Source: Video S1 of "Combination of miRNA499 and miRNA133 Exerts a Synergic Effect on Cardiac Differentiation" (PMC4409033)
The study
The authors make embryoid bodies from mouse P19 embryonic carcinoma cells, transfect them with precursors of miRNA499, miRNA1 or miRNA133, alone or combined, and test how this affects differentiation into cardiomyocytes. The usual inducer, 0.5% DMSO, serves as the control condition.

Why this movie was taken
It is part of a functional test for a caffeine-releasable intracellular calcium store. Embryoid bodies were spread on glass as cell layers and loaded with the calcium dye Fluo-4 AM. Single panel, laser-scanning confocal, low magnification, 512 x 512 pixels, optical thickness 1 µm. False colour shows fluorescence, with red the highest. The methods give one image every 0.8 s, but the file has no clock or scale bar. Caffeine (10 mM) was applied in calcium-free solution to rule out calcium entry; when it is applied or washed out is not marked. The file is unlabelled, so it is unsure whether these cells had DMSO alone or DMSO plus miRNA499 and miRNA133.

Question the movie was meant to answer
Does intracellular calcium change during the caffeine challenge, and if so, in which cells and when?

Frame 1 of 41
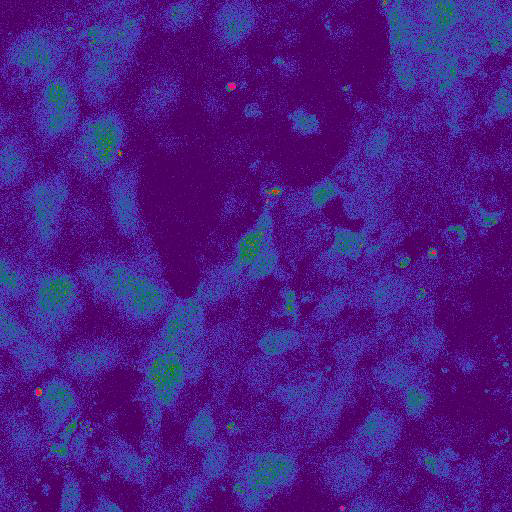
These cells are the spread outgrowth of P19 embryoid bodies, probably a mixture of cardiomyocyte-like cells and cells that took other fates or stayed immature. Each holds cytosolic calcium low by pumping it into the endoplasmic or sarcoplasmic reticulum through SERCA and out across the plasma membrane. In cardiac cells, ryanodine receptors let that store empty into the cytosol to drive contraction. Caffeine makes these receptors open at resting calcium, so a rise in calcium-free solution would point to cells with both a filled store and working release channels. Cells lacking either should stay quiet.

At this moment the layer looks to be at rest: Fluo-4 is low to moderate in nearly every cell, with no cell body near the top of the scale and no group of neighbours raised together. Modest differences, such as the brighter centres of several rounded or elongated cells, may reflect dye loading, cell thickness or nuclear dye as much as calcium, because Fluo-4 is not ratiometric. The few intense specks are much smaller than cells and are probably debris or dying fragments. The dark areas are probably gaps in the layer or cells outside the thin optical section. One frame cannot show whether caffeine is already present.

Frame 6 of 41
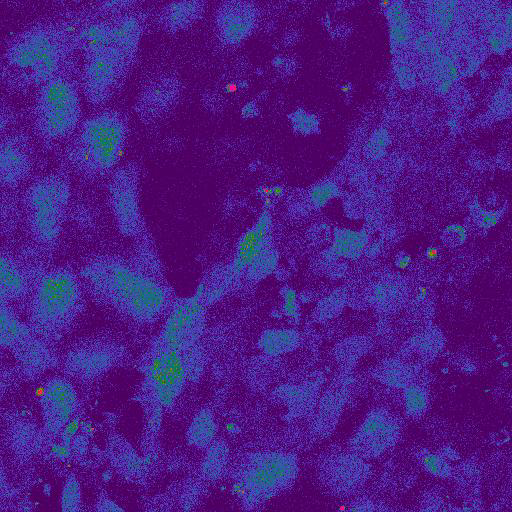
The layer stays at rest: no cell body shows a sustained rise in Fluo-4, and no wave passes between neighbours. Over about 4 s, if the stated 0.8 s interval applies, calcium leaking into the cytosol is probably matched by SERCA uptake and extrusion across the plasma membrane. The same rounded and elongated cells remain the brightest, with their centres still above their edges. That steadiness fits lasting differences in dye loading, thickness or nuclear signal better than ongoing release, though a stable difference in resting calcium is also possible.

No cell flashes repeatedly, so there is no sign of spontaneous beating here, although this sampling could miss brief transients. The dense sheet beside the large gap is perhaps slightly dimmer, but too weakly to call a calcium fall. Either caffeine has not reached these cells, or they have not responded to it yet; the interval serves as a baseline only if the first is true.

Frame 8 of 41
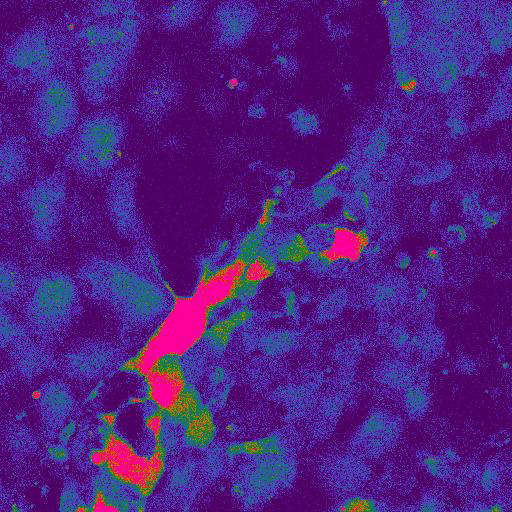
A subset of cells has abruptly released calcium into the cytosol, most likely because caffeine opened their ryanodine receptors and emptied a filled store. Fluo-4 is still at baseline in frame 7, then saturates in a chain of cells running past the tip of the large gap, in a star-shaped cell farther along and in a cell wrapped around a smaller gap. Calcium thus rose within about one sampling interval, nominally 0.8 s, too fast to see where it began or whether it spread.

Just before this, in frame 7, cells across the large gap and around the smaller one shift together away from the large gap, while the rest of the layer holds still. Because the shift precedes any visible rise in calcium, contraction driven by this release cannot explain it; arrival of new solution, possibly with the caffeine, fits better.

Several adjoining cells rise only partway, perhaps with smaller stores, fewer channels or a later start. Most of the layer stays quiet, including cells that were bright at rest, so resting brightness did not predict the response. This selectivity fits a mixed culture in which only some cells have caffeine-sensitive stores.

With caffeine's arrival unmarked, a spontaneous transient shared through gap junctions remains possible; a prolonged rise would argue against a single beat.

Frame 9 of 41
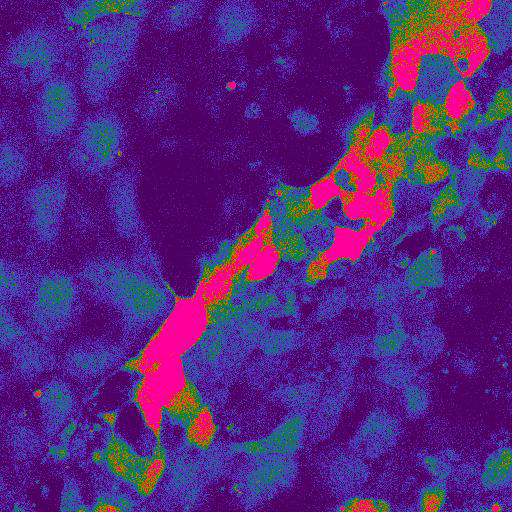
Calcium release now recruits many more cells, including much of the dense sheet beside the large gap, which was still at rest one interval earlier. Fluo-4 jumps from baseline to high or saturated levels within that interval in many cells between the star-shaped cell and that sheet. This could reflect caffeine arriving later or calcium release passing between coupled cells. Line-by-line scanning could also create part of the apparent direction.

Responses remain selective: one polygonal cell rises only slightly between saturated neighbours, and the rounded cells across the gap stay at rest. That fits differing release capacity better than uniform spread through gap junctions.

The cell around the smaller gap has already fallen from saturation to mid-range, as has part of the chain, while the chain's central cells stay saturated. Early decliners are probably clearing calcium through SERCA or Na⁺/Ca²⁺ exchange; such brevity keeps a spontaneous transient possible there.

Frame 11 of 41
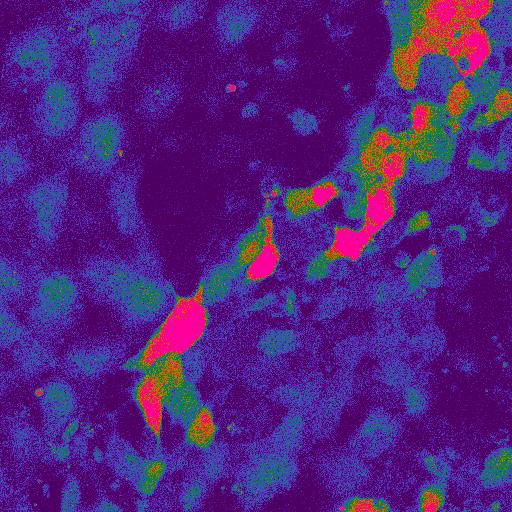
The responding cells are now clearing calcium, each at its own pace, while release is still building in a few others. Within about 1.6 s at the stated rate, the cell joining the gap-tip cell to the rest of the chain drops from saturation almost to rest, and much of the cell around the smaller gap is back near baseline. The gap-tip cell and the star-shaped cell stay saturated, though saturation may hide an early decline. Such contrasts between touching cells suggest that gap junctions, if present, are not equalizing their calcium; store size, pump capacity and buffering probably differ.

In the dense sheet, the lobe along the gap fades as cells farther from it brighten, and a cell at the sheet's outer side also rises, so onset is staggered.

If caffeine remains, its open ryanodine receptors would undo SERCA uptake, so extrusion by Na⁺/Ca²⁺ exchange and plasma-membrane pumps probably matters more than my last note implied. Saturation lasting about 2.4 s in the gap-tip cell favours caffeine over a single beat.

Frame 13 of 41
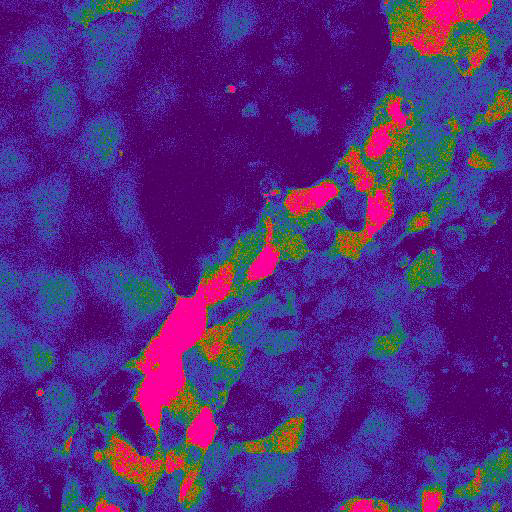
Calcium release starts again in cells that had been clearing it. The cell around the smaller gap, back near rest in frame 11, climbs past mid-range without regaining its first peak. The cell joining the gap-tip cell to the chain beyond had fallen almost to rest, but climbs partway and then nearly saturates. The large neighbour on the gap-tip cell's other side dims first, then saturates within about one interval. A single, complete emptying of the store does not explain these second rises. Perhaps caffeine at a still-rising level triggers partial releases, with SERCA refilling the store between them; in retinal neurons, 10 mM caffeine can evoke two transients even in calcium-free solution (PMC4053414). IP₃-driven oscillations are an alternative.

Release also recruits new cells: slender cells beside the smaller-gap cell, then broad cells on the chain's outer side that had barely responded before, and a thin cell across the gap. The rounded cells there stay almost quiet. Meanwhile the star-shaped cell falls to mid-range, and part of the dense sheet returns to rest as its gap-side lobe rises again. This asynchrony argues against a coordinated beat.

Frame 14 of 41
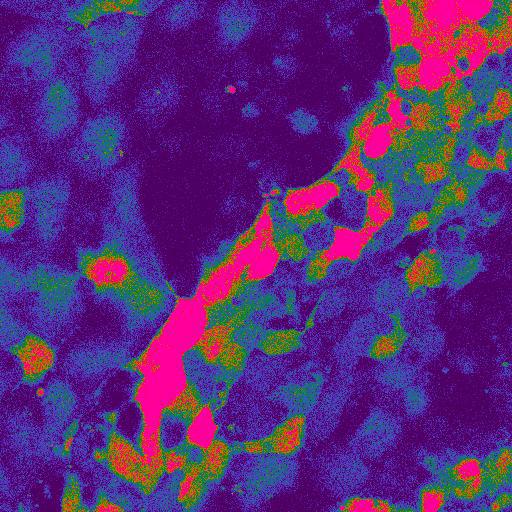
Calcium release is now widening in two ways: recently active cells release again, and new cells join. The star-shaped cell, which had dimmed to mid-range, saturates within one interval, nominally 0.8 s. The dense sheet rises again from its gap-side lobe outward until most of it is saturated, and cells bridging it to the chain rise partway. So the first release cannot have emptied these stores for good; partial release with SERCA refilling remains likely, with IP₃-driven release as the alternative.

Across the gap, one rounded cell saturates and two others rise clearly, so the rounded group is not uniformly unresponsive, as I had implied. The elongated cell between the saturating one and the gap-tip cell hardly changes. Such skipping argues against simple relay through gap junctions and fits a bath-delivered stimulus meeting different thresholds. Several rounded cells still stay quiet, as do dim cells wedged between saturated ones, which probably lack a filled store or enough release channels.

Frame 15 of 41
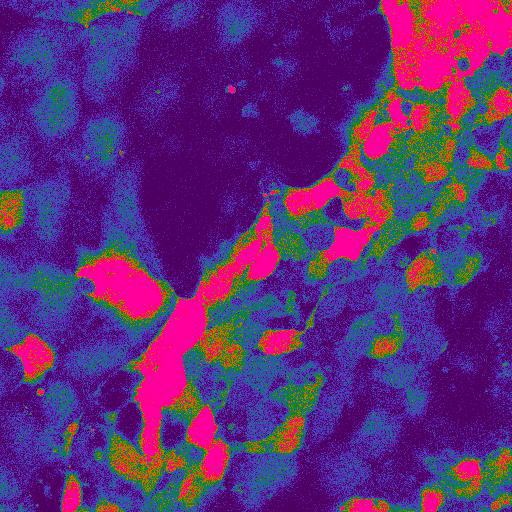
Calcium release completes its spread through the rounded and elongated pair across the gap. The elongated part, which I had called skipped, now saturates along with its partner, so that evidence against relay was only a delay. Its rise came from the side away from the gap-tip cell. If the pair is really one cell, this is probably an intracellular wave, with calcium triggering neighbouring release channels; if two, local coupling or different thresholds would fit.

Other partial responders are also building: a second rounded cell there, the spindle-shaped cell with a thin process and a cell at the chain's far end go from mid-range to near or full saturation. The dense sheet fills further, including a patch that had stayed low, so some dim areas were late rather than unable to release. The gap-tip cell stays saturated while the chain segment beside the gap eases slightly, perhaps as clearance begins. Most other rounded cells remain at rest.

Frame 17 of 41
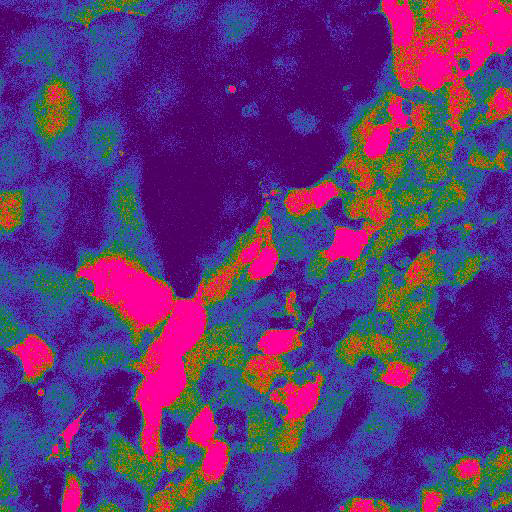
Calcium release is still recruiting cells while earlier responders begin clearing. On the chain's outer side, away from the large gap, a patch of broad cells climbs from near rest to mid-range or above. A neighbouring cell goes from low through intermediate to saturated over two intervals, about 1.6 s if the stated rate holds. This rise is slower than the single-interval jumps seen earlier, perhaps because these cells have fewer ryanodine receptors or receive caffeine more gradually; IP₃-driven release, possibly prompted by neighbours, is an alternative.

Next to the spindle-shaped cell, one cell reaches near saturation and another saturates. Across the gap, a previously quiet rounded cell also rises stepwise, so more of that group was delayed rather than unresponsive.

Meanwhile the chain segment along the gap and parts of the dense sheet decline, yet the gap-tip and star-shaped cells stay saturated. Clearance therefore still differs from cell to cell, and the overlap of late onset with early decline again argues against a synchronized beat.

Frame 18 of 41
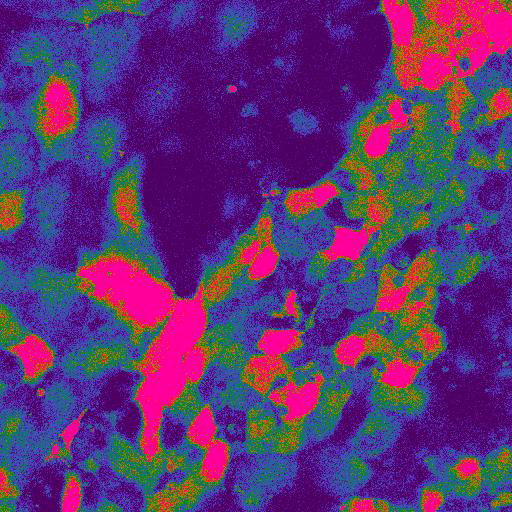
Calcium release is still building in late responders while neighbouring cells clear theirs, so the challenge remains desynchronized. In the cluster at the layer's outer edge, far from the large gap, two cells go from mid-range to saturated within one interval and a third rises strongly. One of them outpaces the cell it touches, which stays mid-range, so any coupling there is not equalizing their calcium. Across the gap, a rounded cell reaches saturation and the elongated cell lining the gap climbs to near saturation at its centre. That central peak may reflect thickness or nuclear dye rather than the release site.

Beside the chain, one cell saturates just as the broad cells next to it drop from mid-range, and the strip between the star-shaped cell and the dense sheet also fades. These weaker responses are brief, probably because smaller releases are cleared sooner. The gap-tip and star-shaped cells stay saturated, which fits continued release or slow extrusion.

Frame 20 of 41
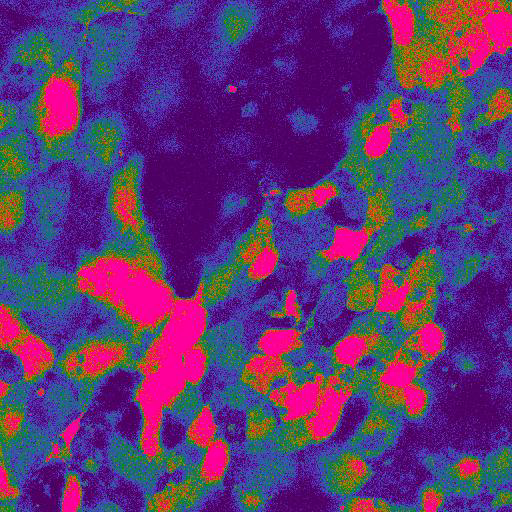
Calcium release is moving on to late responders at the layer's outer edge and across the large gap, while the dense sheet clears. In the outer cluster, an elongated cell climbs from low-to-middle Fluo-4 to saturation over two intervals, nominally 1.6 s, and a rounded cell on the border does the same. Both touch cells that were already saturated, so a local relay through gap junctions or released ATP is possible. A third neighbour, however, holds a steady upper-mid level beside saturated cells, so any coupling does not equalize calcium. These graded rises could also reflect slowly accumulating caffeine reaching higher thresholds.

Across the gap, an oval cell brightens from mid-range to near saturation and a cell beside an earlier responder saturates, so recruitment does not follow one direction.

The dense sheet's interior drops to mid-range or above and the strip below it fades further, probably as extrusion and residual SERCA uptake outpace release. The gap-tip and star-shaped cells remain saturated, hiding any early decline.

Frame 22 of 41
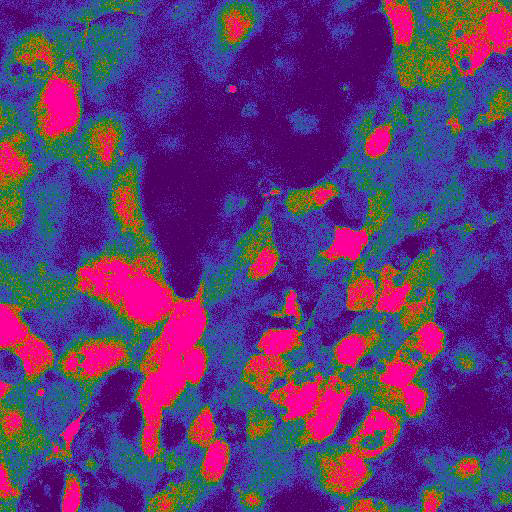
Calcium release is still reaching late responders in the outer cluster and across the large gap, while the dense sheet keeps clearing. Beside the dark slit in the cluster, a cell climbs from low-to-middle Fluo-4 to saturation over two intervals, nominally 1.6 s, leaving a dim, off-centre interior. Because calcium usually enters nuclei readily, that interior is more likely a vacuole or dye-poor compartment, though a lagging nucleus is possible. In the rounded cell next to it, saturation spreads from a bright spot on one side across most of the body, consistent with a calcium-induced release wave, though thickness could contribute.

Across the gap, one rounded cell saturates and two more rise by steps, including an isolated one near the gap's far end. Their separation from the cluster fits gradual caffeine exposure with differing thresholds better than a single relay.

The sheet's lower lobe and a small cell along the gap fade, while the gap-tip and star-shaped cells stay saturated, so recovery still differs between cells.

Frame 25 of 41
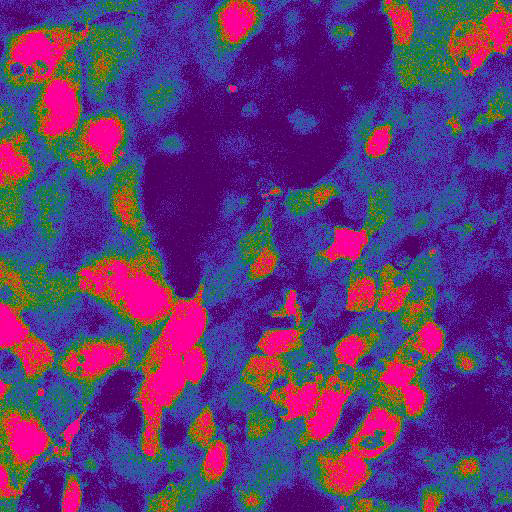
Late release now runs mainly across the large gap and beyond the smaller one, while many earlier responders clear calcium. Across the gap, two partly raised rounded cells saturate stepwise over about 2.4 s nominally, as does the isolated cell near the gap's far end. Beyond the smaller gap, a broad cell with one bright spot brightens across its body, then saturates within three intervals. This could be calcium-induced release spreading through the cell, though the spot may reflect thickness. Such separated, graded onsets still favour caffeine reaching different thresholds over a single relay.

The dense sheet and the outer cluster's side nearest the star-shaped cell fade further, and chain margins begin to dim, probably as extrusion overtakes release from depleting stores. The gap-tip and star-shaped cells remain saturated.

The dim interior in the cell beside the slit persists, favouring a vacuole over a lagging nucleus; a newly saturated rounded cell keeps similar dark inclusions.

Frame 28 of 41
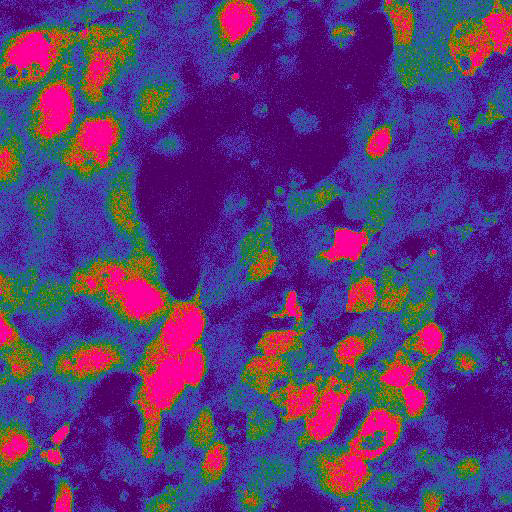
Many earlier responders are now clearing calcium, while release still begins in a few late ones. Across the large gap, an elongated cell rises stepwise from mid-range to a saturated centre, and a previously quiet rounded cell at the gap's edge climbs above mid-range. This again fits rising caffeine reaching different thresholds. In the pair nearer the gap-tip cell, the far part, which released first, fades while the part beside the gap-tip cell stays saturated. The chain's thin tail and the outer cluster's side toward the star-shaped cell also fade gradually, consistent with extrusion outpacing release.

Between the last two frames, cells across the gap and around the smaller gap shift together away from the large gap, while the star-shaped cell and outer cluster barely move. The same cells moved the same way in frame 7, about half as far, just before the first release, and a speck inside the large gap moves now too, on a different course. That favours a second change of solution, possibly washout, over contraction. The broad cell beyond the smaller gap shrinks and dims abruptly in this same step, so leaving the thin optical section may explain its loss better than calcium clearance.

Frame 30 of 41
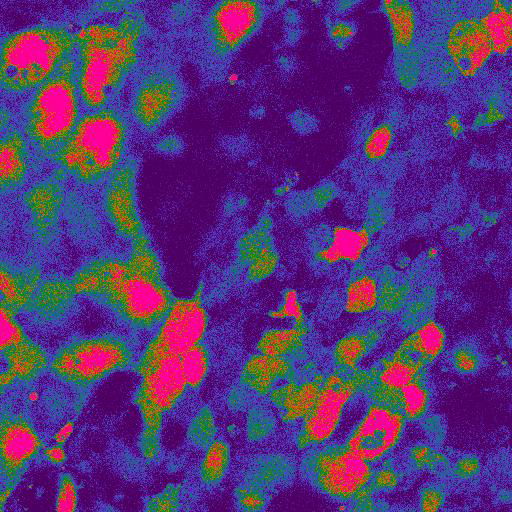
Calcium clearance now reaches the strongest responders along the chain. The gap-tip cell, saturated since frame 8 (about 17 s at the stated rate), drops just below saturation along one side, while its core and the next cells stay high. The chain's thin tail falls further toward baseline. In the pair beside it, the far part fades and saturation retreats to the body next to the gap-tip cell. The star-shaped cell hardly changes, so recovery remains cell-specific.

In the last interval, responders that did not move begin to dim together, more than twice as fast as before, in the chain, dense sheet and outer cluster alike, while cells that never responded barely change. Stores emptying one by one would not be expected to do this at the same moment in groups at different stages. Coming within two intervals of the shift, it favours caffeine washout, which would close ryanodine receptors and let SERCA retain calcium alongside extrusion; washout is still not marked.

Release persists across the large gap, where the elongated cell's saturated centre enlarges. Cells around the smaller gap drift partway back toward the chain, and the broad cell beyond it widens and brightens again. This supports my view that its earlier loss reflected movement, though renewed release is possible.

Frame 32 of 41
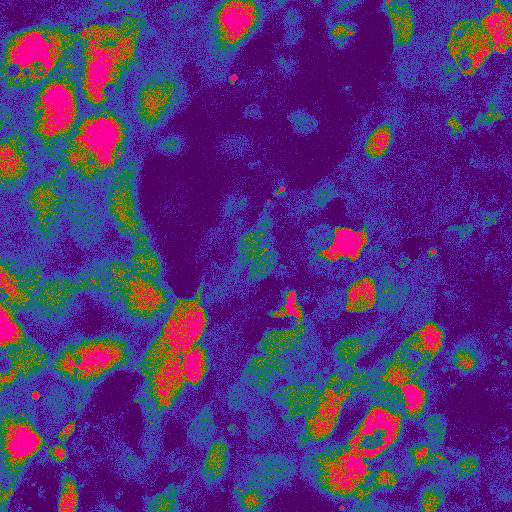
The chain and outer cluster now clear calcium together. The gap-tip cell and the next large chain cell lose much of their saturation over two intervals, nominally 1.6 s, and the thin tail is back near rest. In the pair across the gap, the part beside the gap-tip cell joins the far part in decline, while the outer cluster's inner cells and the dense sheet's lobe fade further. The fall is graded over both intervals, unlike the one-interval rises of the first responders, as expected if pumping and exchange set the pace.

The faster decline begun in the last note continues in separate groups at once, so caffeine washout remains the better explanation, although it is unmarked and emptied stores could contribute. Patchiness argues against bleaching: the small cell against the chain, the star-shaped cell and several rounded cells across the gap stay saturated. The star-shaped cell responded early, so late onset alone cannot explain slow recovery; larger stores or weaker extrusion are possible. A small cell at the cluster's edge still brightens at its centre, so release has not entirely stopped.

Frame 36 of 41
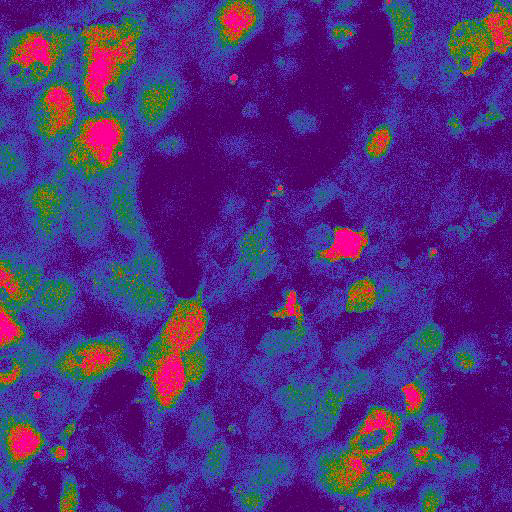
Most of the layer keeps clearing calcium, but one chain cell releases again, so its store was not spent as my last note implied. The large chain cell next to the gap-tip cell, which had already released at frames 8–9 and again from frame 13, brightens stepwise until most of its body saturates. Nothing around it shifts, so movement through the optical section does not explain the rise. The small cell pressed against it falls from saturation to mid-range over the same four intervals, nominally 3.2 s, so any coupling between them is not equalizing calcium. The rise probably means that SERCA partly refilled the store before ryanodine or IP₃ receptors reopened. It does not rule out caffeine washout, but neither washout nor depletion alone explains it.

Elsewhere extrusion dominates, probably with SERCA uptake. The outer cluster's inner cells fade close to rest, the part of the pair beside the gap-tip cell drops close to its resting level, and a rounded cell across the gap returns near rest. Saturation also shrinks in the vacuolated cell beside the slit. The star-shaped cell remains saturated, which could reflect weak extrusion, continued release or calcium overload in a damaged cell.

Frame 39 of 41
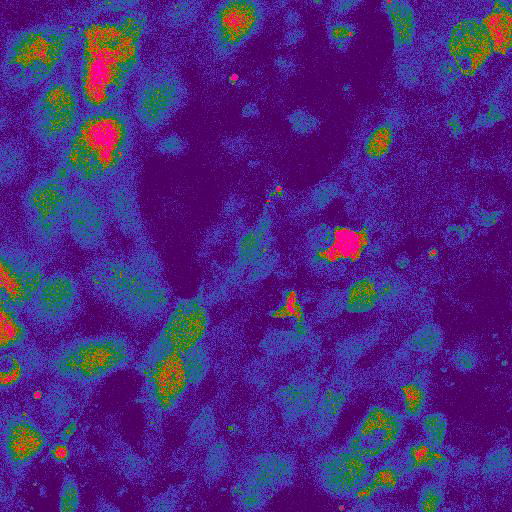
Calcium clearance now dominates across the layer, including the chain cell that had released again. Its saturation persists through frame 37, breaks up in frame 38 and is lost by frame 39, so this third release lasts only a few seconds, far less than the long second one that began at frame 13 and more like the brief first. A partly refilled store that soon ran down would explain this; caffeine washout would also help end it. The gap-tip cell falls to mid-range alongside it, and the small cell against the chain nears rest.

Distant cells decline over the same three intervals, nominally 2.4 s: the vacuolated cell beside the slit and its rounded neighbour lose their saturation, as do several rounded cells across the large gap. This similar timing favours a shared cause such as washout, though general store depletion remains possible.

The star-shaped cell and the cores of one rounded and one elongated cell across the gap stay saturated. Since those two keep their peak as neighbours fade, extrusion capacity or continuing release probably differs from cell to cell.

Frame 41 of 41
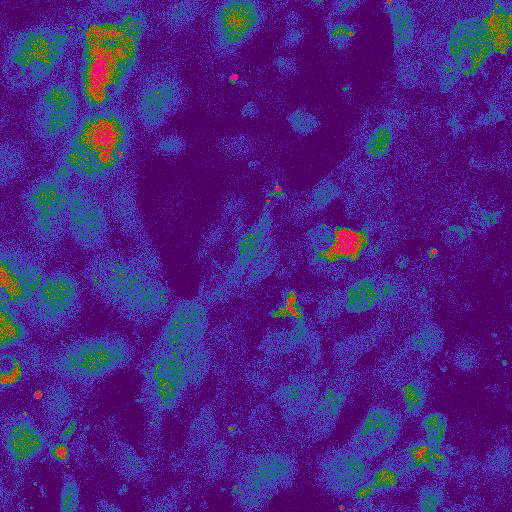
Calcium clearance now reaches nearly every responder, and no cell visibly starts a new release. Over two intervals, nominally 1.6 s, the gap-tip cell falls to about its resting level and the chain cell that released three times drops from mid-range to low Fluo-4, its far end lagging. The oval cell across the gap and the vacuolated cell beside the slit also dim. Separate groups falling together still favours caffeine washout, with SERCA refilling stores alongside extrusion, though depletion could look similar.

The star-shaped cell begins to lose saturation from its edges, as does the rounded holdout across the gap; the elongated holdout's core barely shrinks. This weakens my suggestion of irreversible overload in the star-shaped cell and favours slow clearance or prolonged release.

Overall, calcium rose in many but not all cells from frame 8, with staggered onsets. Given calcium-free solution, this supports caffeine-releasable stores, but cannot by itself identify cardiomyocytes or the miRNA condition.

